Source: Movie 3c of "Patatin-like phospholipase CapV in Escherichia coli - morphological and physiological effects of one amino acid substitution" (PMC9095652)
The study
The authors overexpress CapV, or a variant with one amino acid changed (Q329R), from an arabinose-inducible plasmid (pBAD28) in E. coli and compare cell shape, division, motility and other traits with an empty-vector control.

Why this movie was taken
It is part of the work on the cell division machinery. MinC is an inhibitor of FtsZ-ring assembly, known from earlier work to move between the poles of normal rod-shaped cells. The cells are live E. coli MG1655 derivatives (strain PB318) making MinC fused to mCherry (red, shows where MinC is) and carrying the CapV Q329R plasmid; companion movies 3a and 3b show the vector control and normal CapV. Single-panel time-lapse fluorescence microscopy, cells on agarose pads, ×100 objective. Only red fluorescence is shown. No clock or scale bar is visible in the frames supplied, and the frame interval is not stated; the file has 202 frames but only about three distinct images.

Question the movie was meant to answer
Where is MinC in cells expressing CapV Q329R, and does its distribution change over time?

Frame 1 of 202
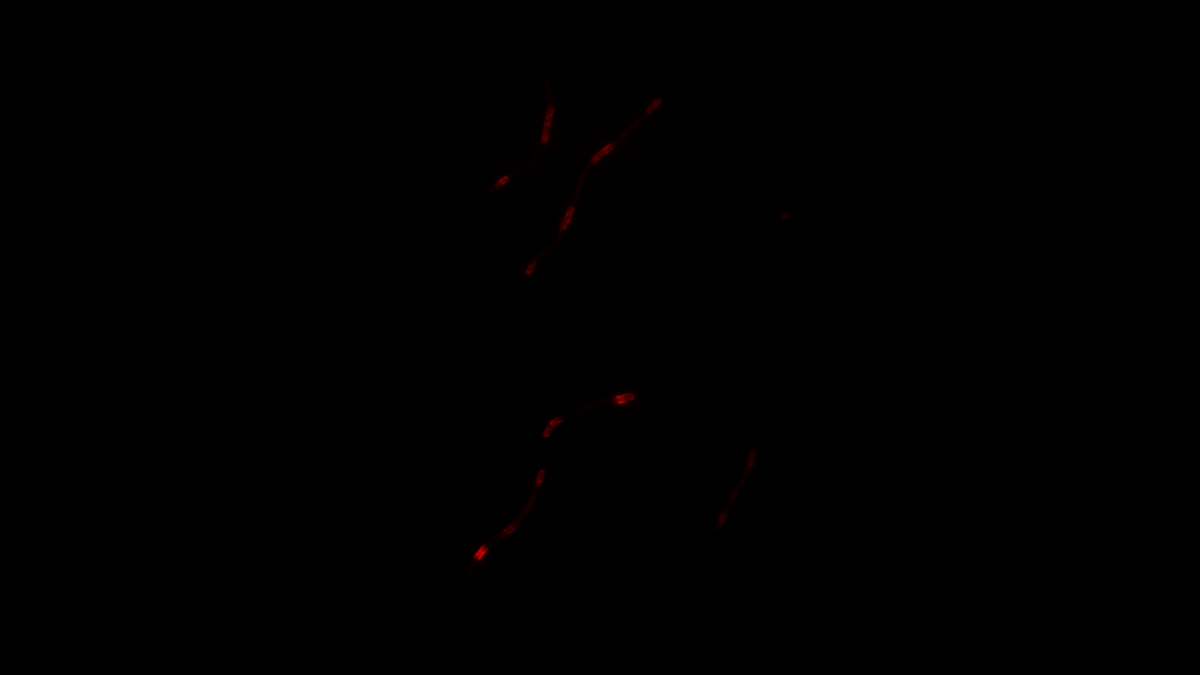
These *E. coli* cells make CapV Q329R and carry MinC-mCherry, which reports where the division inhibitor sits. From other work, MinD-ATP binds the inner membrane and recruits MinC, which blocks FtsZ-ring assembly; MinE then stimulates MinD's ATPase and releases both into the cytoplasm, to rebind elsewhere. In a normal rod this cycle swings MinC from pole to pole, keeping its time-averaged level lowest at midcell, where the ring forms. The movie asks whether CapV Q329R disturbs that cycle.

The cells are now long filaments, so growth has apparently continued without matching division. MinC is gathered in separate zones along them: the longest filament holds four at fairly regular spacing, two at its ends and two inside, joined by dim stretches that probably hold mostly cytoplasmic MinC. Several zones are brighter along the cell's sides than in its core, as expected for membrane-bound MinC. Two filaments continue faintly beyond their last bright zone, so some poles currently hold little MinC.

This resembles the multi-zone pattern known from filaments blocked in division by other means, suggesting that Min patterning still works here. One frame cannot separate oscillation from fixed patches, and without a membrane marker some filaments could be cells lying end to end.

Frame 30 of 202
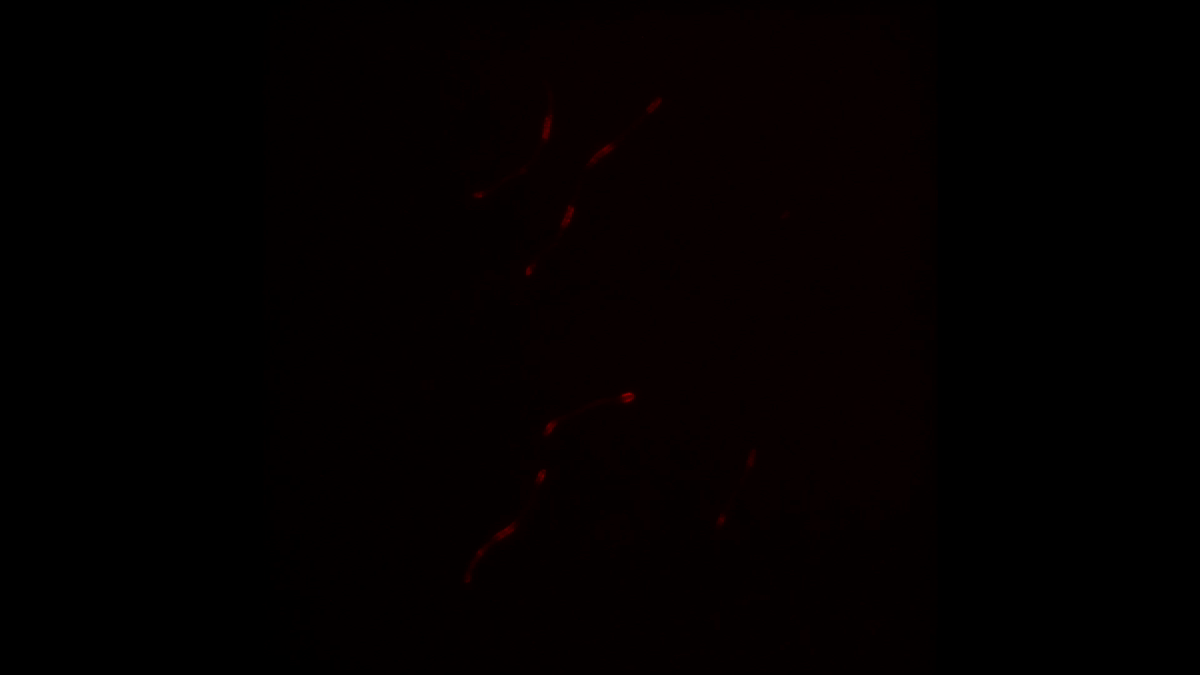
MinC is mobile in these filaments: it has left some zones and gathered in others, while the cells themselves have barely moved. In the two filaments whose poles held little MinC before, the subpolar zone has emptied or faded to a remnant. MinC now sits on either side of it, at the once-dim pole and farther inward, where one filament's existing zone has lengthened and the other shows a small new spot. This argues against fixed patches and fits Min cycling, in which MinE probably strips MinD and MinC from one membrane zone and they rebind where MinE is scarce.

Elsewhere, some end zones have shortened toward their poles, as known for Min zones shrinking from a MinE-rich edge. The longest filament keeps its four zones in place, so any cycles are not synchronized between cells. MinC has not yet been seen returning to an emptied site, so oscillation is likely but unproven, and its period is unknown. All five filaments dim together by about 40% while the empty background rises, so the dimming probably comes from how this exposure was recorded or displayed and is not evidence that the cells lost MinC.

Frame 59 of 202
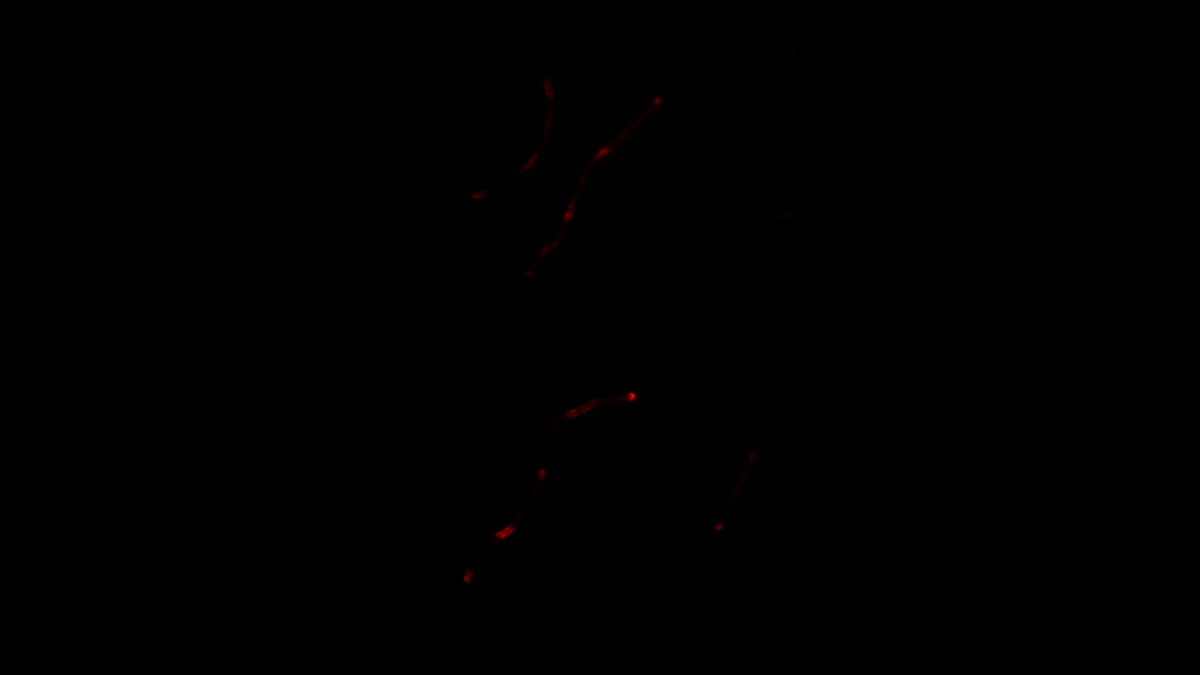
MinC is still being relocated, now in the longest filament too. Its zones have shrunk, one pole has nearly emptied, and a new zone lies between that pole and the nearest inner zone. The stretches between zones are brighter there, probably because MinC released from shrinking zones is rebinding thinly.

The middle filament has lost MinC from one end and gained a long zone in its interior, brightest along both sides, as expected at the membrane. At the other end, a zone that lined both walls is now a compact polar cap, consistent with MinE stripping MinD and MinC from its inner edge. In the uppermost filament, a bright zone has faded while MinC has built up at the nearby pole and where only a small spot lay before. In the lowest filament, the subpolar remnant has cleared, leaving MinC as a polar zone and a shortened interior zone.

Alternating zones strengthen the case for working Min cycling despite filamentation. A full return to an emptied site is still not clear.

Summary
In *E. coli*, MinD-ATP is known to carry MinC to the membrane and MinE to release both, so MinC cycles and FtsZ-ring assembly is restricted to where MinC is scarce. Here the CapV Q329R cells are filaments holding several MinC zones, and the zones move through a complete cycle while the cells barely move or grow. The file holds seven distinct exposures, starting at frames 1, 30, 59, 88, 116, 145 and 174.

At frame 1, the longest filament has four zones, and two other filaments have dim poles beyond subpolar zones. By frame 30, MinC has left or thinned at those subpolar zones and appears on either side, while the longest filament keeps its four zones. Frame 59 catches the longest filament in transition, with shrunken old zones and weak signal between them; the middle filament is also changing from end zones to one interior zone. By frames 88 and 116, the longest filament has three zones exactly in its former gaps and nearly empty poles, and the middle and short filaments hold MinC in the interior only. At frame 145 the old zones refill, and by frame 174 all five filaments have nearly regained their frame 1 pattern (profile correlation 0.83 to 0.92). MinD and MinE were not imaged, so their role is inferred.

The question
In CapV Q329R filaments, MinC sits in multiple zones, at poles and at intervals along the interior, often brighter along the sides as expected for membrane-bound protein. Its distribution changes over time and returns: zones empty, their neighbours or gaps fill, and the first sites fill again.

One full alternation, out and back, is therefore seen in all five filaments, taking about five to six exposures. This shows active oscillation, as in division-blocked *ftsZ* filaments, where MinD forms an oscillating striped pattern [PMC1484588]. The exposure interval is unknown, so no period in seconds can be given, and a faster cycle sampled sparsely is not fully excluded, although the intermediate stages argue against it. Exposures differ in brightness and background, so MinC level cannot be judged. The files available as 3a and 3b decode as bright-field scenes without MinC fluorescence, so no comparison with the controls was possible.

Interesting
First, the two phases have different zone numbers: four and three in the longest filament, two and one in the middle and short ones. This is what a standing wave would give, and a zone crossing the exact middle of the longest filament suggests it is one continuous cell, not two end to end. Confidence is fairly high for the alternation and moderate for single-cell continuity; a membrane dye would test the latter.

Second, same-phase zones are spaced similarly, within about 20%, in filaments that differ more than twofold in length, so longer cells seem to add zones rather than stretch them. Other filamentous *E. coli* show a Min wavelength of about 8 µm [PMC2749335]. The uppermost and lowest filaments cycle less symmetrically, their two ends being out of step, perhaps because their lengths do not fit a whole number of zones. Confidence is moderate for spacing and low for the cause; rapid imaging with a scale would test both.

Third, cells stay filamentous although MinC oscillates and leaves gaps that might permit division. The block may therefore lie in FtsZ assembly or later steps rather than in Min positioning. However, in the longest filament the gaps of one phase are the zones of the next, so no site is free of MinC throughout, and excess MinC-mCherry could contribute. Confidence is low; imaging FtsZ with MinC, and expressing CapV Q329R in a *minC* deletion, would test it.

